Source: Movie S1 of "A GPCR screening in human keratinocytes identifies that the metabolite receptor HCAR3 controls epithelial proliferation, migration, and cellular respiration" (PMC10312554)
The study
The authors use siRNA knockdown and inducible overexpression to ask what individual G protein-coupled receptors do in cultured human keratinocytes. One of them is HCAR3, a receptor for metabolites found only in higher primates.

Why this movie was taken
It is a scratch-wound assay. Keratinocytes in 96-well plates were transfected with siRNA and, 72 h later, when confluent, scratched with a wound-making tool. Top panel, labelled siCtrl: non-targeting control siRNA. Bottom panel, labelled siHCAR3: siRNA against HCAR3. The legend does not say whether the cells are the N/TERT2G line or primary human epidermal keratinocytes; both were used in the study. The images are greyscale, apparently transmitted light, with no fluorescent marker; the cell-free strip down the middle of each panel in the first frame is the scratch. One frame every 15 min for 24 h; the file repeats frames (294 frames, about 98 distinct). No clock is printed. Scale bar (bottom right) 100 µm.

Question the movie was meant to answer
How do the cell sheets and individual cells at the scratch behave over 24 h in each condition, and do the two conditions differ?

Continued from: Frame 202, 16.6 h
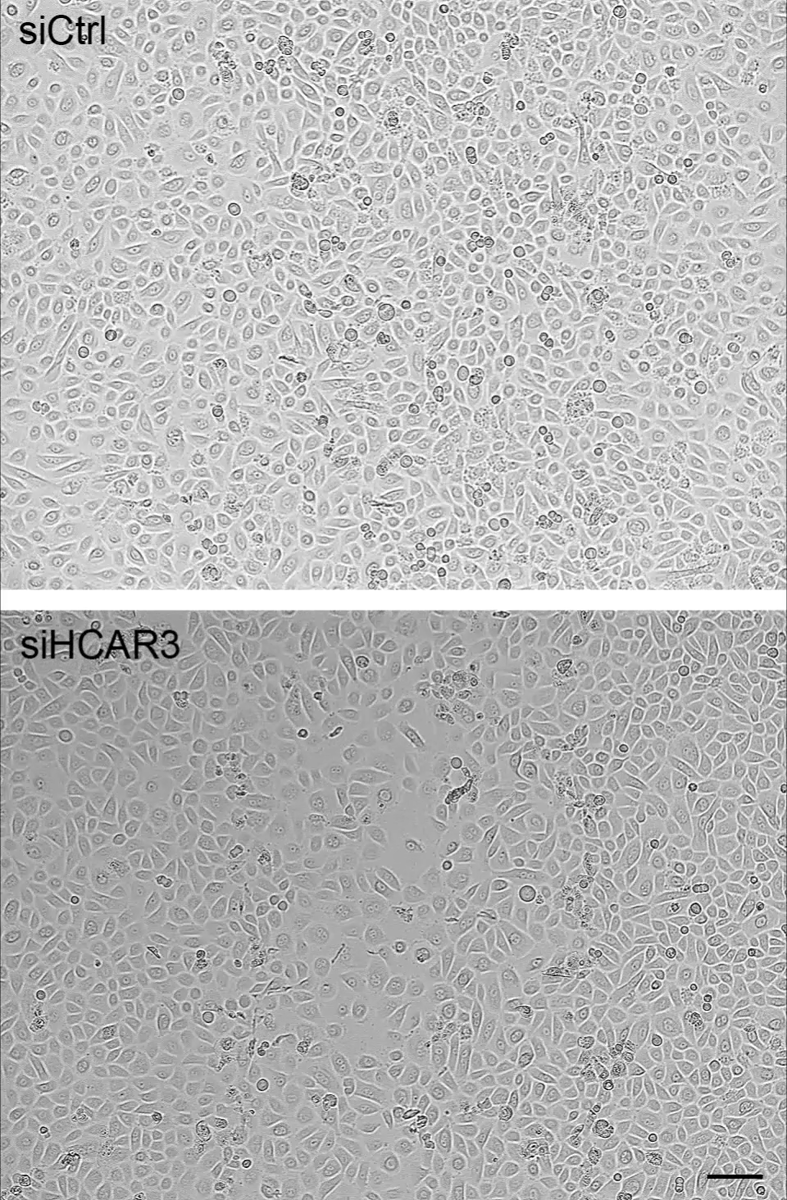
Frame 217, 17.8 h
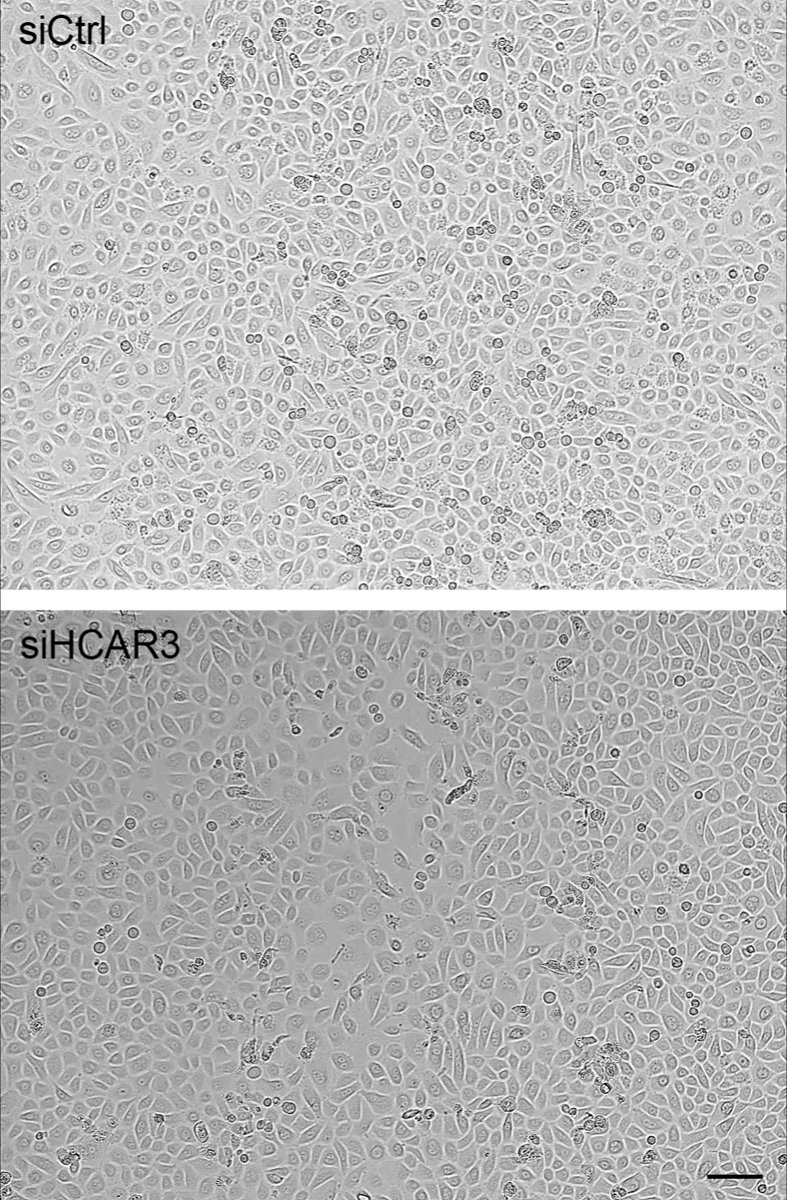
The siHCAR3 keratinocytes are consolidating the bridges between their fronts, but still have not sealed every pocket. Lower along the wound, flattened cells now cover most of the ground that was thinly occupied at 16.6 h. The pocket that held an isolated cell has gained a few cells and narrowed only slightly, and thin openings persist farther along. Closure is therefore local: pockets probably fill when neighbouring cells spread or crawl in, and linger where few cells arrive. That fits patchy supply from the compact sheet, although slow crawling could give the same pattern.

Control keratinocytes keep drifting together along the covered wound, at about 30 µm/h on one flank, 20 on the other and 15 near the midline, with almost no inward flow left. The layer therefore moves collectively while its cells still shear past one another, fastest on the looser flank. The large cell that was rounded from 16.2 h appears as a pair by 16.8 h, so my "possibly in mitosis" now looks right. Small rounded cells become more numerous around the midline and many persist without clearly splitting and respreading, so they should not all be counted as divisions; some are probably dying or loosely attached cells.

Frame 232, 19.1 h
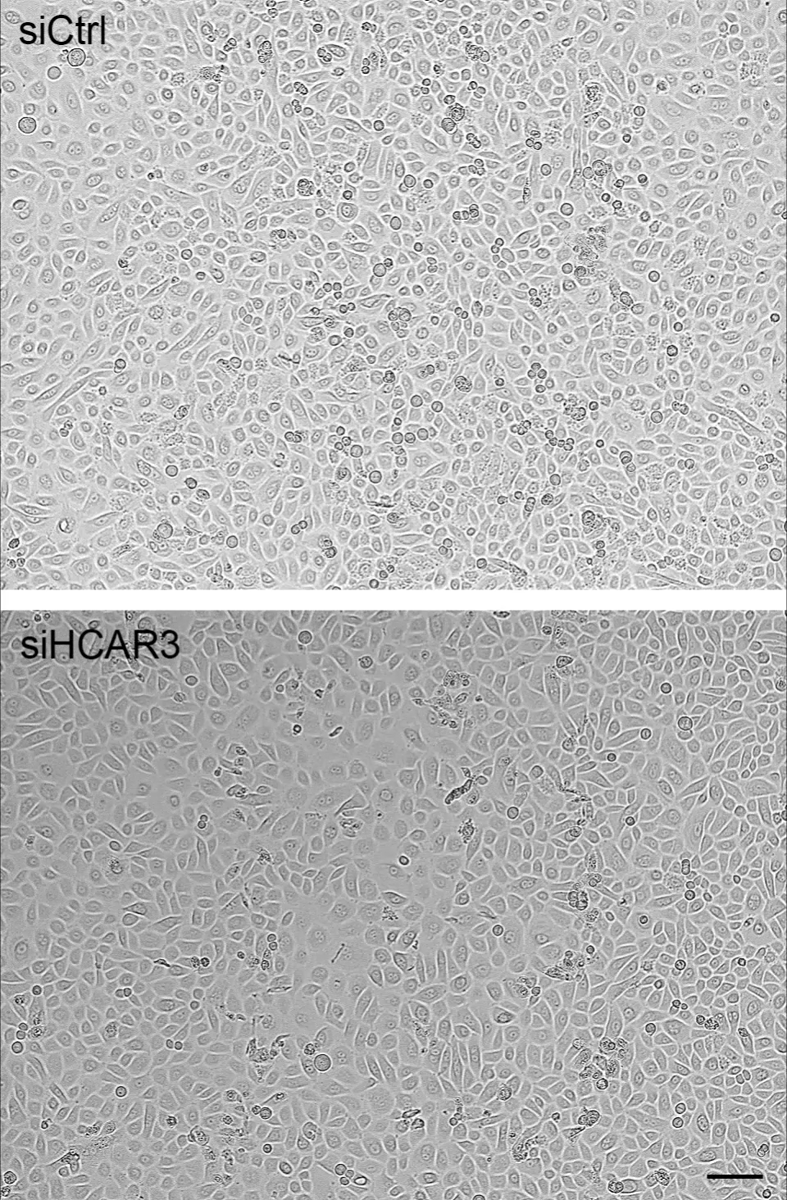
After HCAR3 knockdown, keratinocytes have nearly finished covering their wound, at least 8 h after control filled its last openings at about 10.2 h. Broad, flattened cells now occupy most of the pocket that held only a few cells at 17.8 h, leaving thin, irregular spaces; the low contrast of flat lamellae makes complete sealing hard to judge. Cells in the former gap remain larger and more widely spaced than those in the compact sheets, so spreading, as well as migration, probably covers the final ground. This supports a delay in coverage rather than an inability to close.

Control keratinocytes still drift together along the wound at about 15-30 µm/h, with no net front, whereas the siHCAR3 sheets move at about 10 µm/h or less. Beside a long spindle-shaped cell, one large cell stays rounded from about 18.2 to 18.8 h and appears paired by 19.1 h, probably a division. New large rounded cells on the looser flank, and a couple in siHCAR3, may also be entering mitosis. Knockdown therefore has not obviously abolished mitotic entry, but these few cells cannot reveal division rates.

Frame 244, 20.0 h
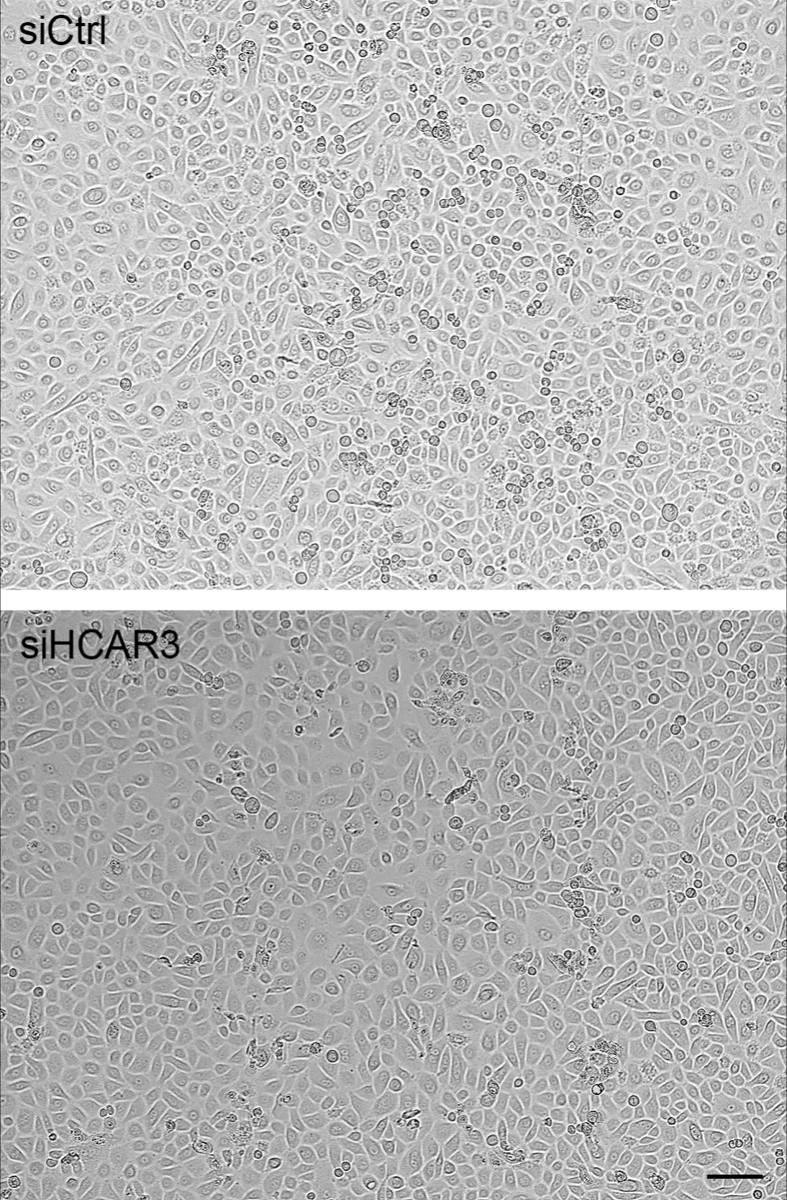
The siHCAR3 keratinocytes are now holding their cover rather than advancing a front, and their layer remains quieter than control. Flat, widely spaced cells still line the former gap, and the thin spaces left at 19.1 h are hard to tell from pale lamellae, so coverage is close to complete but sealing is unproven. Dark remnants stay almost in place, many still in two bands near the old edges, whereas control clumps and rounded cells shift between neighbouring frames. Local movement is about 7-11 µm/h here against 25-30 in control, so the cells themselves are slower, not only the remnants on them.

Control keratinocytes keep drifting along the wound despite high density, so crowding has not yet arrested motility. Several large cells newly round up by 19.9-20.0 h, probably for mitosis, and one in siHCAR3 is rounded by about 19.4 h and remains so. The small rounded cells in control now clearly outnumber those in siHCAR3, concentrate around the former gap and mostly do not respread. In other epithelia, crowding makes live cells extrude (PMC12571905); some here are probably being shed in that way or are loosely attached.

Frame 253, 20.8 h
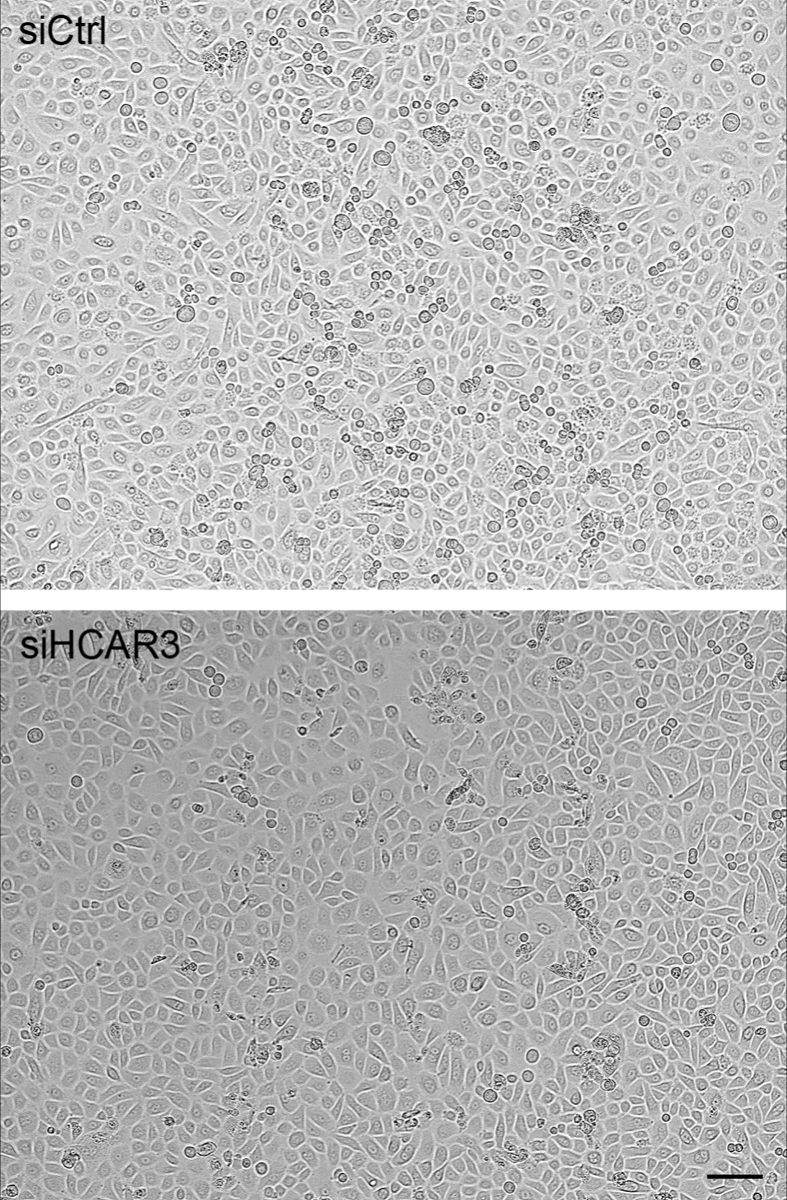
Control keratinocytes are still dividing in a crowded layer whose flow is changing direction. One flank keeps drifting along the wound at about 25 µm/h, but the other now moves away from the midline at about 15 µm/h, the reverse of its earlier inward stream; probably the packed centre is pushing or crawling outward. Near the midline, a large cell that was flat at 20.0 h is round by 20.3 h and stays so to 20.8 h. This quick rounding fits mitotic entry, when cells loosen substrate adhesions and cortical actomyosin stiffens. On one flank, a large cell rounded through 20.5 h gives way to two smaller, touching cells by 20.8 h, probably daughters. Several more large cells have rounded by 20.8 h, so density and renewed contact have not arrested the cell cycle.

The siHCAR3 keratinocytes mainly maintain their flattened cover. A pale space beside remnants near one end persists, so sealing there remains uncertain. Away from the former gap, one cell rounds by 20.3 h and stays round, again probably in mitosis. The fewer rounding cells here could reflect slower cycling, but also different density or timing; the clearest difference remains the slower advance into the wound.

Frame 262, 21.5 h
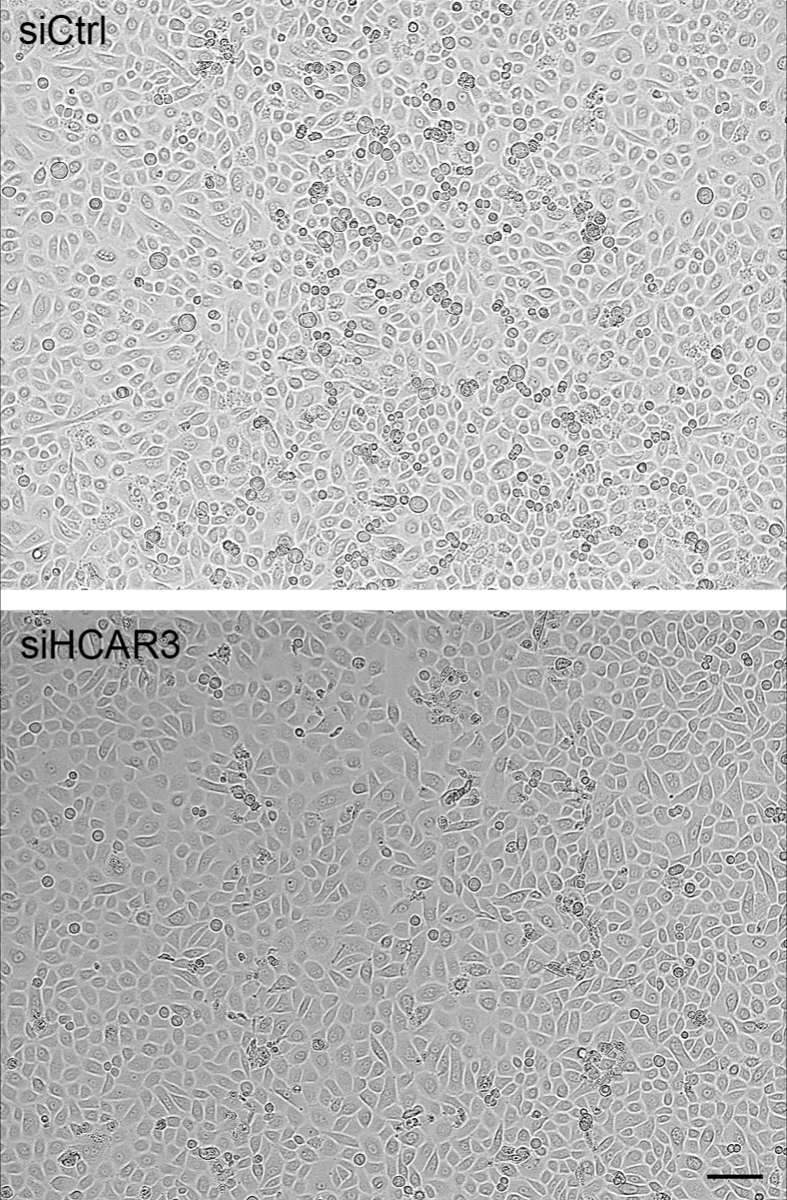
Control keratinocytes are completing divisions while others enter mitosis, so the crowded layer is still adding cells. The large cell near the midline that was round by 20.3 h has lost its single round outline by 21.0 h, probably having divided. A second one nearby is flat at 20.5 h, round from 20.8 to 21.3 h and apparently splitting by 21.5 h, about 45 min after rounding, which is a usual length for mitosis in cultured human cells. Around them the layer now spreads apart: both flanks move away from the midline at about 10-15 µm/h, while one also keeps drifting along the wound. This probably relieves the packing that earlier inward flow and division produced. Clusters of small rounded cells move without clearly respreading.

The siHCAR3 layer shows little net change. Cells adjust shape within the flattened cover, remnants stay almost in place, and the pale space near one end has not clearly filled. With most of the wound covered, little directed advance remains; this fits a quieter layer, but does not show whether knockdown still restrains motility.

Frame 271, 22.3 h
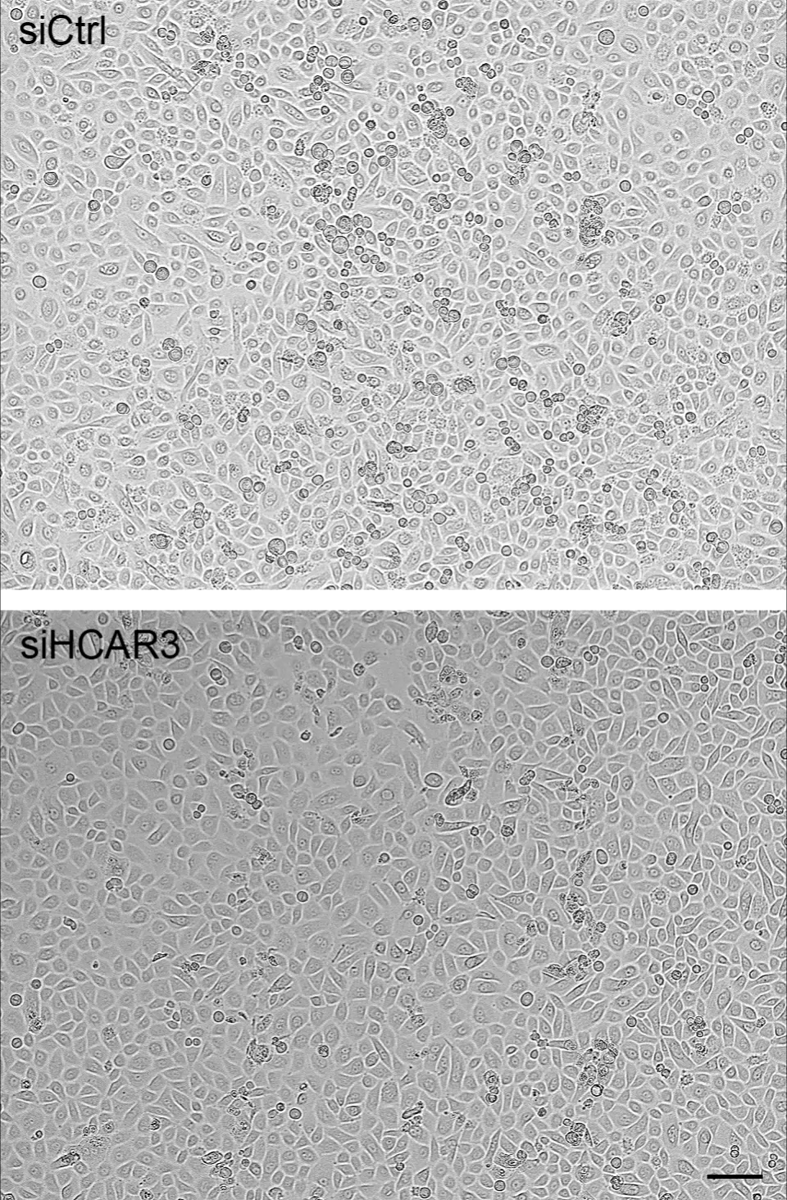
Control keratinocytes are finishing a run of divisions in the crowded layer. Of the large round cells present at 21.5 h, one in the former gap is a touching pair by 21.8 h and both daughters are still rounded at 22.3 h. One on a flank stays single to 21.8 h and is a pair by 22.0 h; these daughters are no longer obvious as round cells at 22.3 h, so they have probably respread. Daughters must rebuild integrin adhesions and junctions to rejoin the sheet, and do so here at different speeds. Both flanks continue to ease away from the midline at about 10 µm/h, while clusters of small rounded cells persist around it, which fits loosely held or dying cells better than division.

The siHCAR3 layer remains largely static, moving at about 7-11 µm/h, and the pale space near one end still looks open, though narrower. One large cell within the former gap is newly round by 22.3 h, probably entering mitosis. Cells covering the wound may therefore still cycle, although its division is not yet seen.

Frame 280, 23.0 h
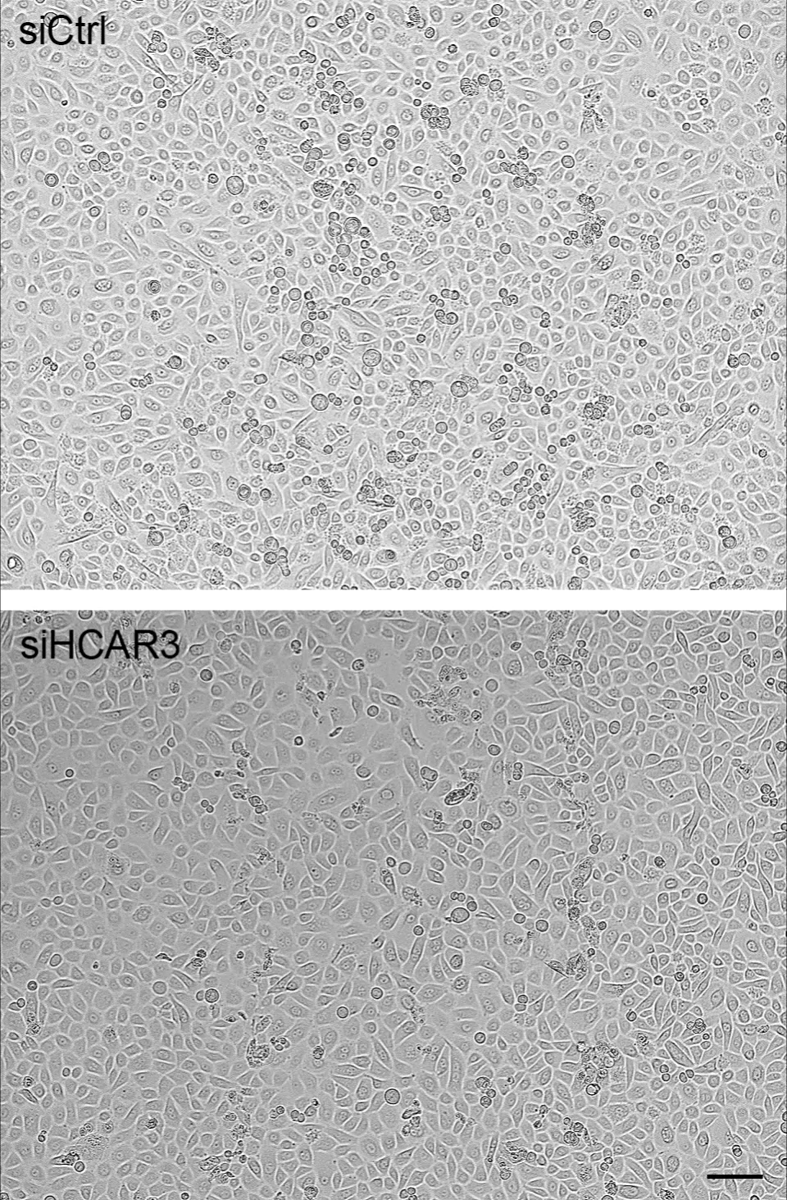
Control keratinocytes have started another round of mitotic entry, so the layer keeps adding cells more than 12 h after it filled its gap. Within the former gap, one large cell is clearly round by 22.5 h, stays so at 22.8 h and gives way to smaller touching cells by 23.0 h, probably daughters. Two more are round by 22.8 h and have not split. Another goes from flat and elongated to round between 22.8 and 23.0 h, a speed that fits mitotic adhesion loss and cortical tension. Surrounding cells still move at about 30 µm/h, one flank drifting along the wound and away from the midline.

The siHCAR3 layer barely shifts, but its cells are cycling too. The large round cell noted at 22.3 h is still single at 22.5 h, shows a line across it at 22.8 h, like a metaphase plate, and is splitting into two by 23.0 h, a division. Two others round up in the former gap, one by 22.5 h. Knockdown therefore permits division, which makes a complete cell-cycle block an unlikely explanation for slow closure. The pale space near one end persists.

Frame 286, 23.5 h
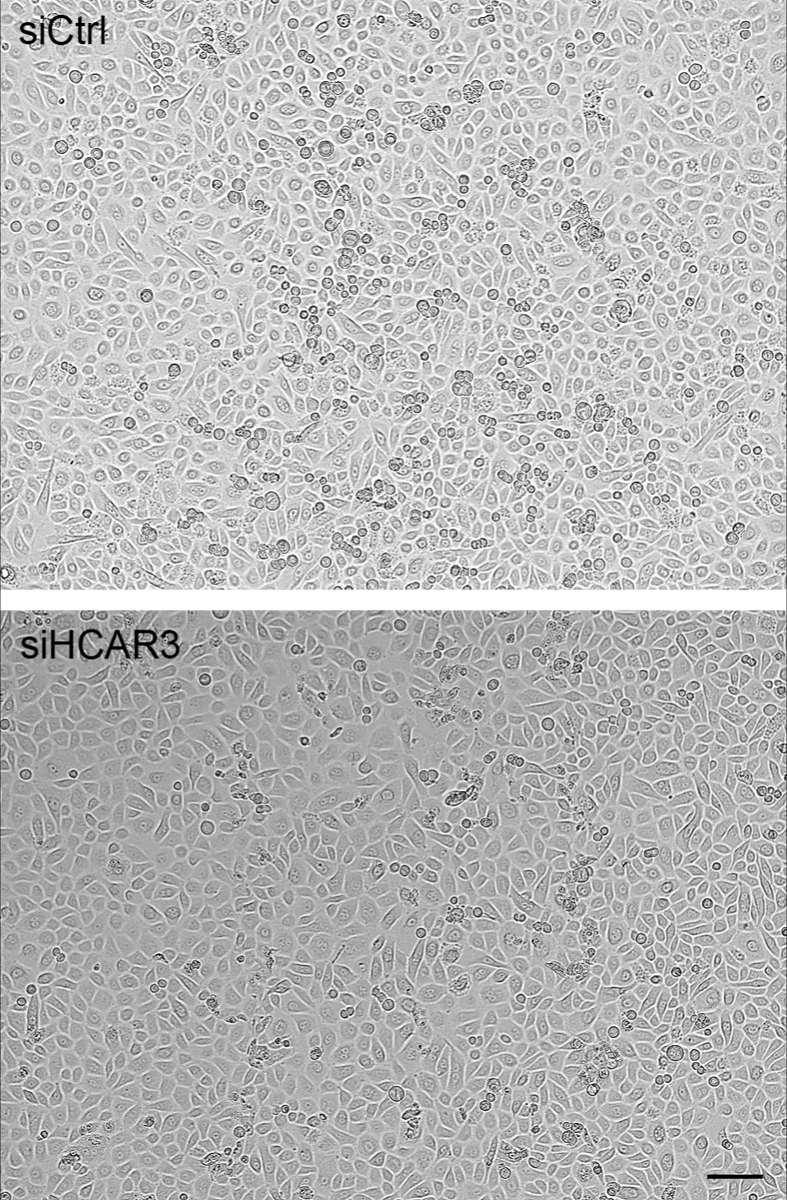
Control keratinocytes continue to divide in the crowded layer. One large cell in the former gap that was still round at 23.0 h stays round at 23.3 h and is a tight pair of rounded cells by 23.5 h, probably daughters that have just separated and not yet regained their grip on the substrate. Another that was round from 22.8 h is already a pair at 23.3 h, while the cell that rounded up at 23.0 h is losing its single outline by 23.5 h. Flat neighbours still move, while clusters of small rounded cells shift without clearly respreading, so density has stopped neither cycling nor local movement.

After HCAR3 knockdown, cells mostly hold their places, but both divide and die. In the former gap, one small round cell becomes a touching pair by 23.3 h and another by 23.5 h, and a large round cell shows a plate-like line across it at 23.3-23.5 h, probably metaphase. Another large cell that rounded at 23.0 h is a ragged, granular body by 23.3 h, probably dying. The pale space near one end has now mostly filled as several cells move or spread in, so cover is close to complete. With the wound mostly covered, this late quietness says less about HCAR3 than the earlier slow advance.

